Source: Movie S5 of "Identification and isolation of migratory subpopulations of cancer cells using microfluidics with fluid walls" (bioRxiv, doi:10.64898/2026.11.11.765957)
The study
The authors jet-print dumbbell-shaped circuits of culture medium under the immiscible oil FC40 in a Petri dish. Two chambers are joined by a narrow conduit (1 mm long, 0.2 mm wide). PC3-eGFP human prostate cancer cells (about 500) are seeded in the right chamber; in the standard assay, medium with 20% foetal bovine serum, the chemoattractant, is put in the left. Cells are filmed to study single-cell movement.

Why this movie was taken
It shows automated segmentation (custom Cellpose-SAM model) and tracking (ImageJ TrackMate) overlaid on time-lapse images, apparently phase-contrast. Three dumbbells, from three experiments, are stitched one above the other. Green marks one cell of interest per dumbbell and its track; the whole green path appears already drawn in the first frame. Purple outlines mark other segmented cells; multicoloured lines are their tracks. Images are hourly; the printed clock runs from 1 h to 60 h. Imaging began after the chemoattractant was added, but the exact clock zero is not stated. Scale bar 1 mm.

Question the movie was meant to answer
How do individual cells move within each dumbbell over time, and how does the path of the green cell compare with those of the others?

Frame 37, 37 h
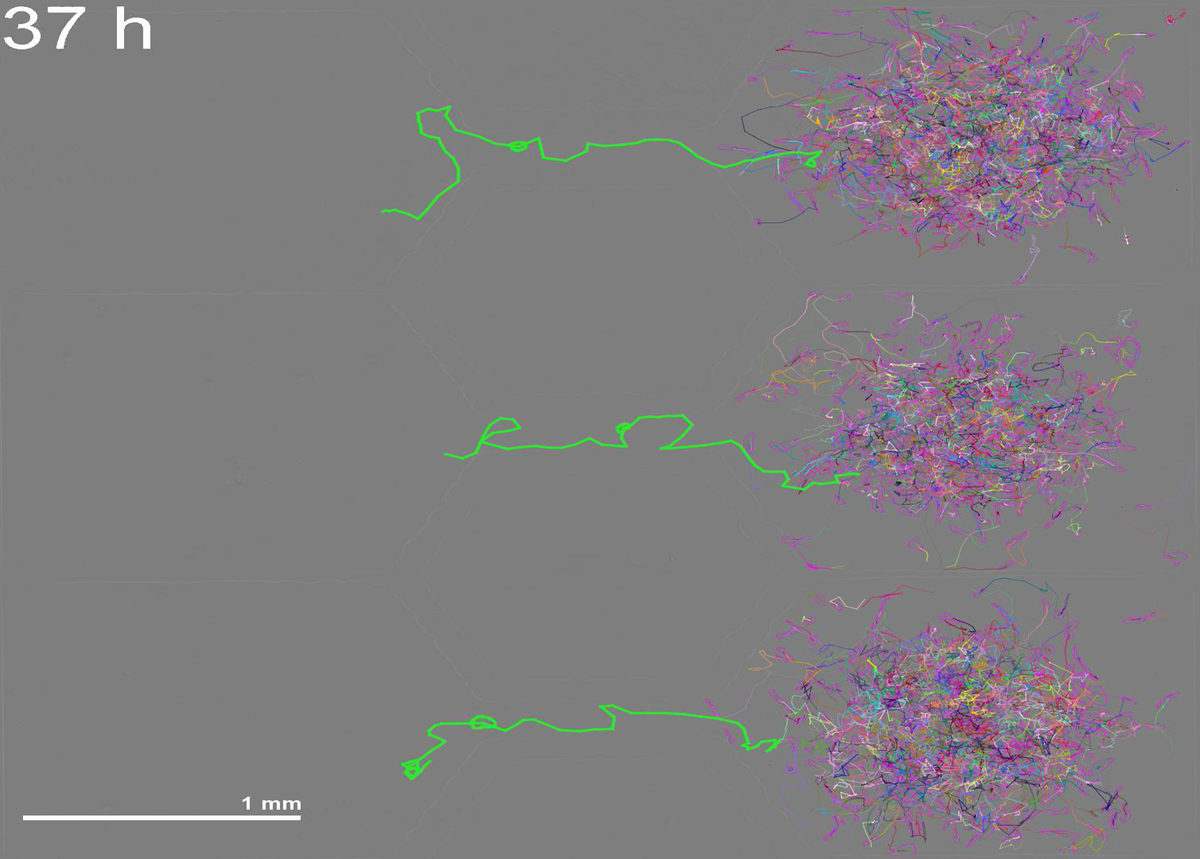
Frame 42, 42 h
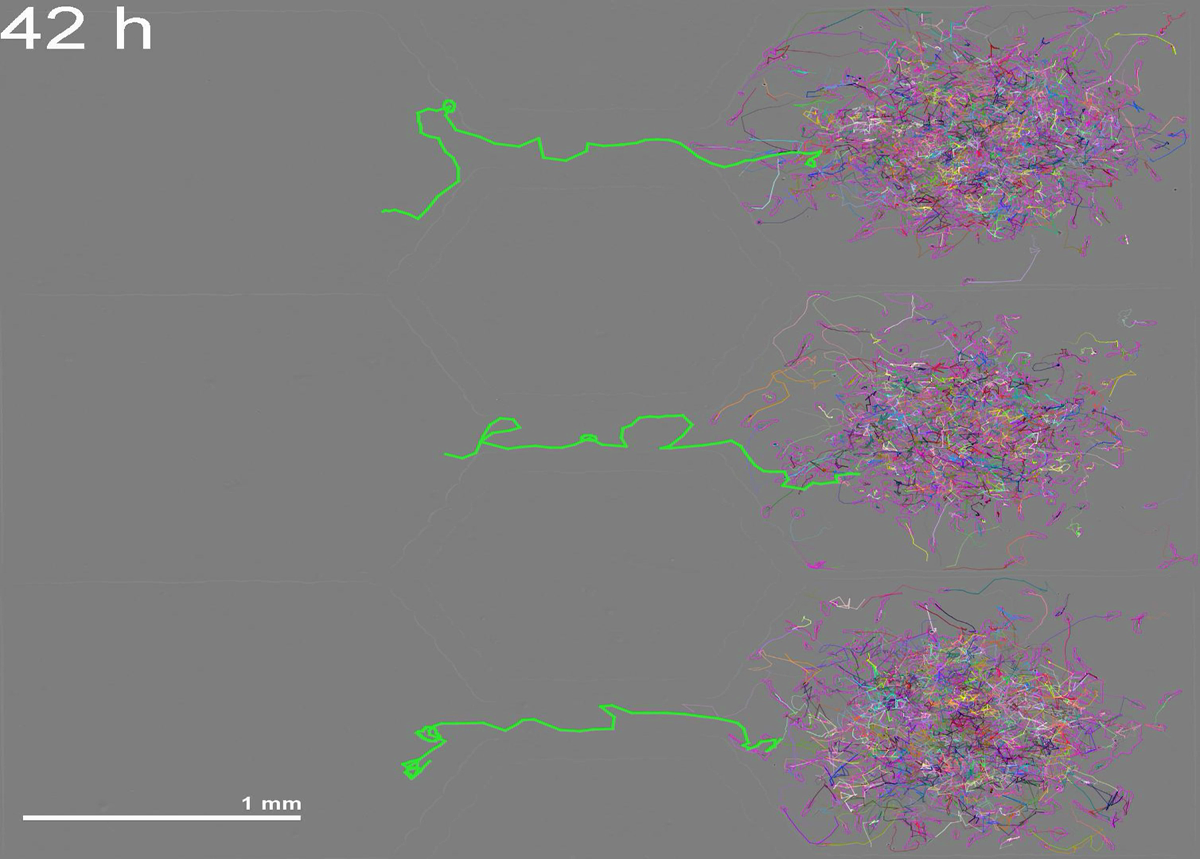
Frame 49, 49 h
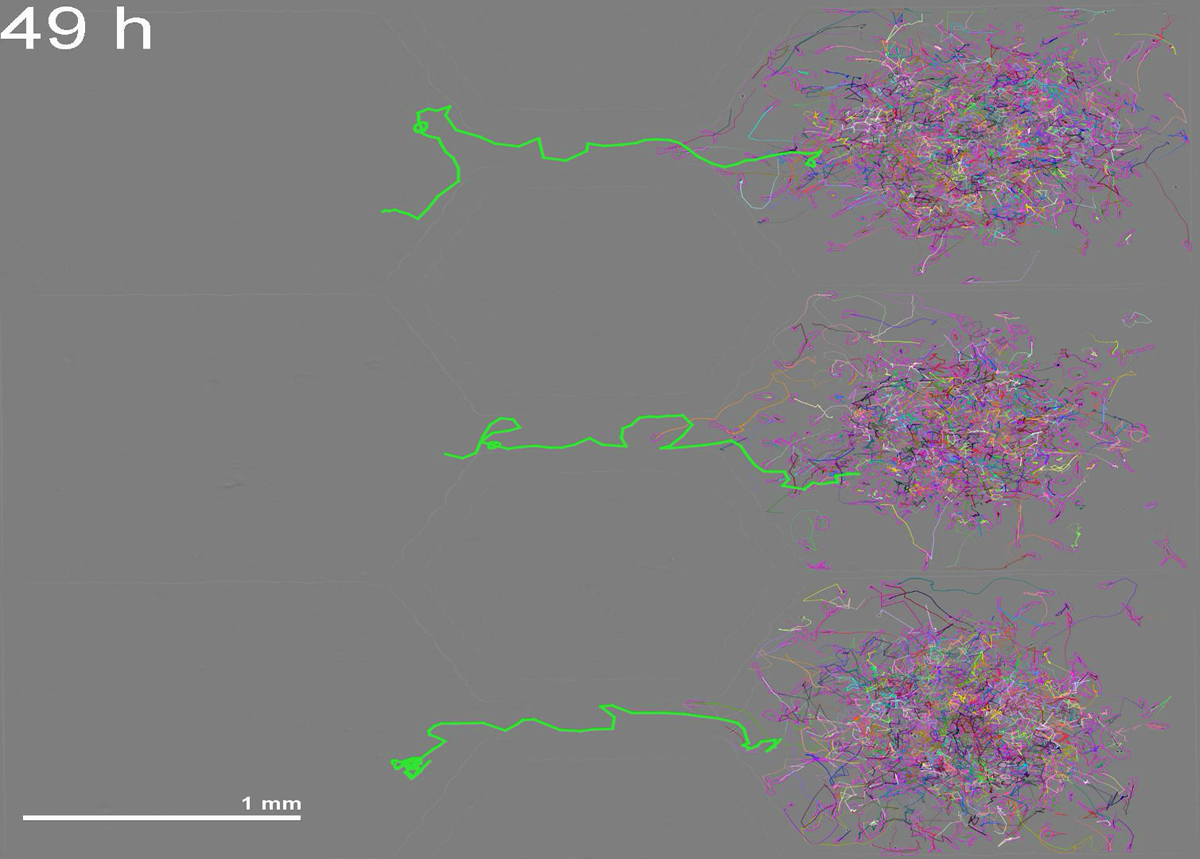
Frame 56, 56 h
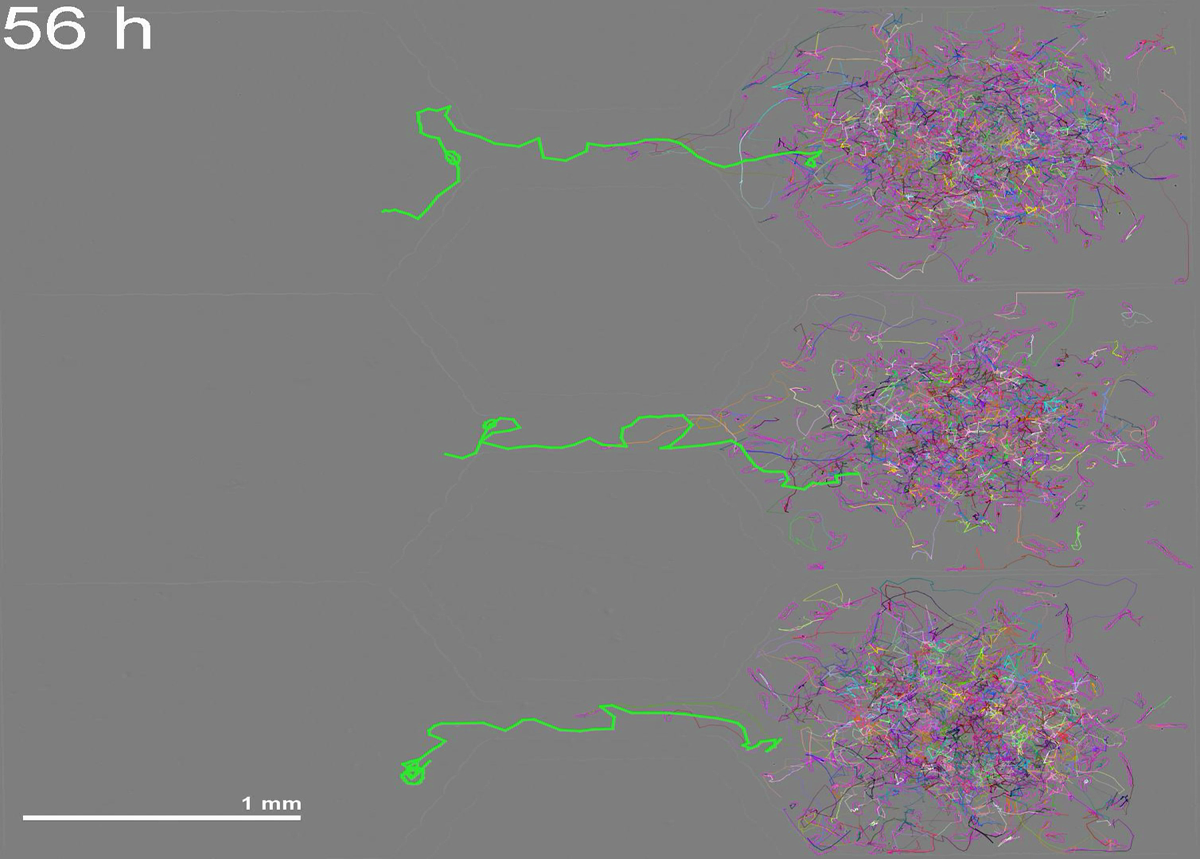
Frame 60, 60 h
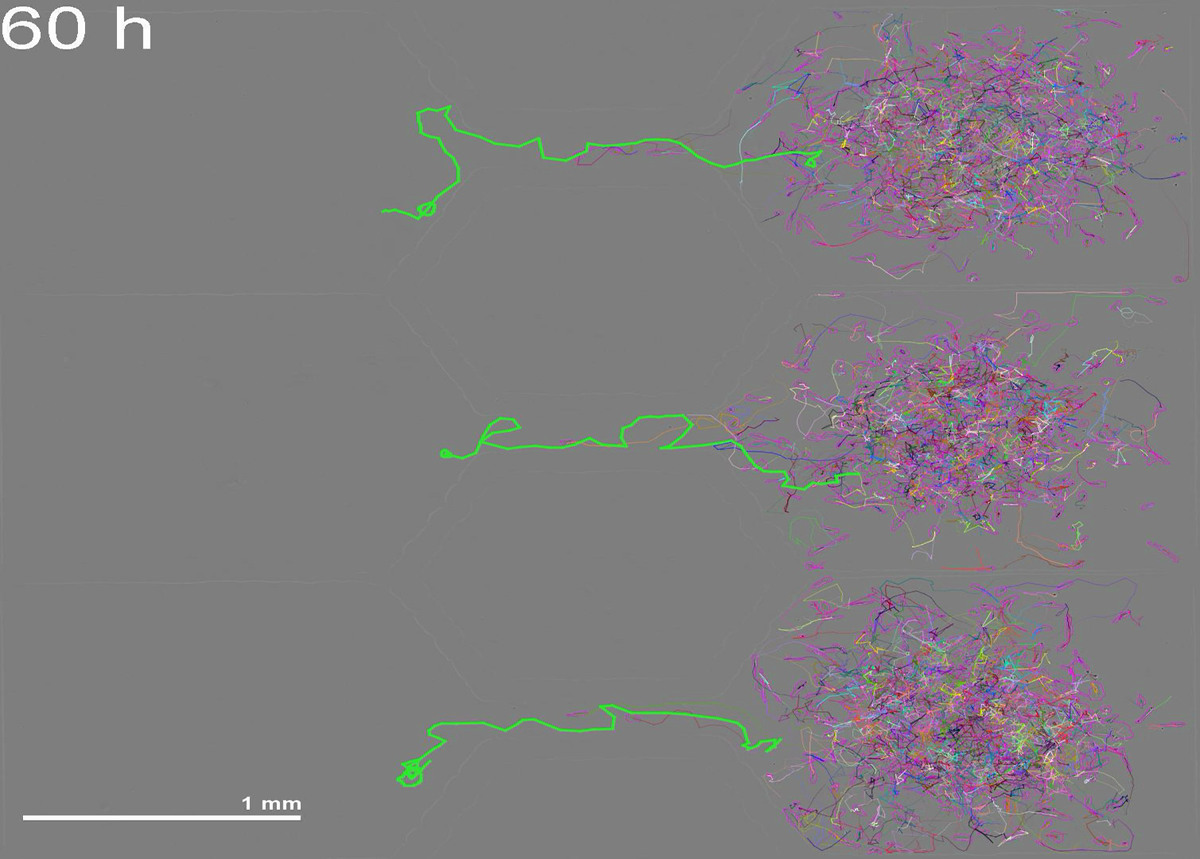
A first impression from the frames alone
Some later entrants approach the conduit along the sloping chamber wall: a geometric funnel. Seen: in the middle dumbbell an unselected track runs from the colony's upper flank diagonally along the taper toward the conduit mouth (37-44 h) and on into the conduit by 60 h. In the upper dumbbell tracks arc round the flank toward the mouth (about 41-49 h). These routes differ from the green path, which leaves the colony's conduit-facing side. Inference: a cell that simply follows a wall would be delivered to the conduit by the tapered shape, giving apparent chemotaxis without sensing. The serum gradient also points to the mouth, so both remain open.

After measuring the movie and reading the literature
Cancer cells near a liquid wall move along it
Prostate cancer cells within about 50 micrometres of an oil wall tend to move along it, and 3 of 10 traced channel entrants ran along the sloping wall first, but no reliable preference for the channel direction was found and the slope probably explains little of the entry.

What could not be tested comes first: no movie has blunt chambers or no serum, so the cause of these routes is untested. The test proposed by the first reader, how many entrants touched the taper, was run and does not favour the funnel.

The routes themselves are real. I traced the oil walls and followed outlined cells in Movie S4, which shows the same dumbbells without track clutter. Three of ten traced entrants ran along a sloping wall: one in the middle dumbbell (1-44 um from the wall, entry at 42 h) and two in the upper (entries at 46 and 50 h; the second was missed by the reader). All three are followers, but 3 of 7 against 0 of 3 first entrants is no real difference. The lower dumbbell has none. Distances use a corrected scale because the movie is squashed.

Cells near walls do tend to move along them. Steps within 50 um are aligned with the taper (0.36 [0.17, 0.52]) and with straight walls (0.51 [0.39, 0.62]); beyond 50 um alignment vanishes. Cell shape agrees, and Movie S1, six dumbbells pooled, repeats it (0.58 [0.48, 0.68]). Simulated cells that only bounce give 0.17, sliding cells 0.43. Straight walls and S1 exceed the bounce value; the S5 taper alone only reaches it at its lower bound. Cell length was not modelled.

I found no reliable direction along the taper: mouthward drift is 0.6 um/h [-11.6, 11.3] in S5 and 6.5 [-2.2, 16.0] in S1. Dumbbells disagree in sign (+8.0, -4.4, -3.5), and one bin beside straight walls does drift towards the conduit side (5.3 [0.7, 10.1]), so a modest bias remains possible.

The taper is unlikely to drive entry. Five of ten entrants had touched it in the previous 10 h; simulated cells without wall affinity give 52-54%. Making the chamber tapered raises simulated entry only from about 4.3 to 5.5 per 350 cells. With 0% serum and the same tapers the paper counts almost no entrants (Fig. S7), so serum matters, as an attractant or by raising motility. My model, which has no gradient, does not reproduce that near-zero count.

The paper does not discuss wall following in what I read, though Fig. 6B contains one such track. It concedes exploratory entry and excludes followers. Figures 1, 2, 3 and 5 were read only as captions. The nearest opened paper is PMC4338181, cancer cells following a funnel-shaped gel interface; an oil contact line is the new setting.

Verdict: observation confirmed; wall following probable (0.75); funnel as a main cause of entry unlikely (0.1). Measuring alignment and entry routes in the authors' serum-free dumbbells would be the next test.

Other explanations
1. Plain confinement, no wall affinity (0.2). For: gives alignment 0.17; entrant contact 5 of 10 is what it predicts; the S5 taper interval touches 0.17; elongated cells cannot lie across a wall and this was not modelled. Against: 0.51 at straight walls and 0.58 in S1.

2. Serum sensing steers cells along the taper (0.1 to 0.15). For: serum raises entry (Fig. 4Ci, S7); drift intervals allow up to 11 um/h (S5) or 16 um/h (S1); S1 and upper-dumbbell point values are positive; straight walls at 50-100 um drift conduit-ward, 5.3 [0.7, 10.1]. Against: S5 taper mean 0.6 um/h, two of three dumbbells negative; authors state gradients exist only within the conduit.

3. Colony spreading carries cells to the wall. For: at 200-350 um from the taper cells move towards it (away-from-wall -6.0 [-8.4, -3.5] um/h). It can supply cells but does not itself explain alignment limited to 50 um. Compatible with the best explanation.

4. Tracking or outline artefact. Swaps and merges occur near the mouth, but runs are visible by eye, and shape alignment needs no linking.

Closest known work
Nearest opened: PMC4338181 (keyword passages). Same: cancer cells (MDA-MB-231) guided along a funnel-shaped boundary, with a serum gradient. Differs: 3D, collective, gel-gel interface. What is left as new: short-range following of an oil/medium contact line by single adherent cells in 2D.

Also opened: PMC9185686 (keyword passages): macrophages tracked in FC40-walled circuits towards C5a. Same walls and tracking; the retrieved passages describe no wall following.

Abstract or opening only, not opened: PMC3112217 (cancer cells at tapering solid microchannels), PMC3798417 (ratchet stiffness patterns), PMC7377449 (Dictyostelium on adhesive stripes), PMC4876399 (boundary-following sperm), PMC5997297 (contact guidance, MDA-MB-231), PMC11198392 (fluid-walled dumbbells, neurons). Six searches were run. That cells follow edges is established knowledge.

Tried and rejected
- Fraction of entrants touching the taper as a test: not discriminating (simulated 52-54% without wall affinity, 61% with; observed 5 of 10).
- Followers versus first entrants: 3/7 versus 0/3, too few.
- Mouthward drift as evidence for sensing: not detected, but intervals are wide and one straight-wall bin is positive.
- S5 scale bar and angles: image squashed, bar too long.
- Simulated entry as an absolute number: it predicts about 4-5 per 350 cells without any gradient, close to the 10 or more crossings in three dumbbells, yet Fig. S7 shows near zero at 0% FBS. The model used motility of serum-assay cells (simulated step about 35 um against 24-26 measured), so only ratios are used.
- Bootstrap units: tracks in a check, time-by-wall or time-by-dumbbell blocks in a check, so the a check intervals may be too narrow.

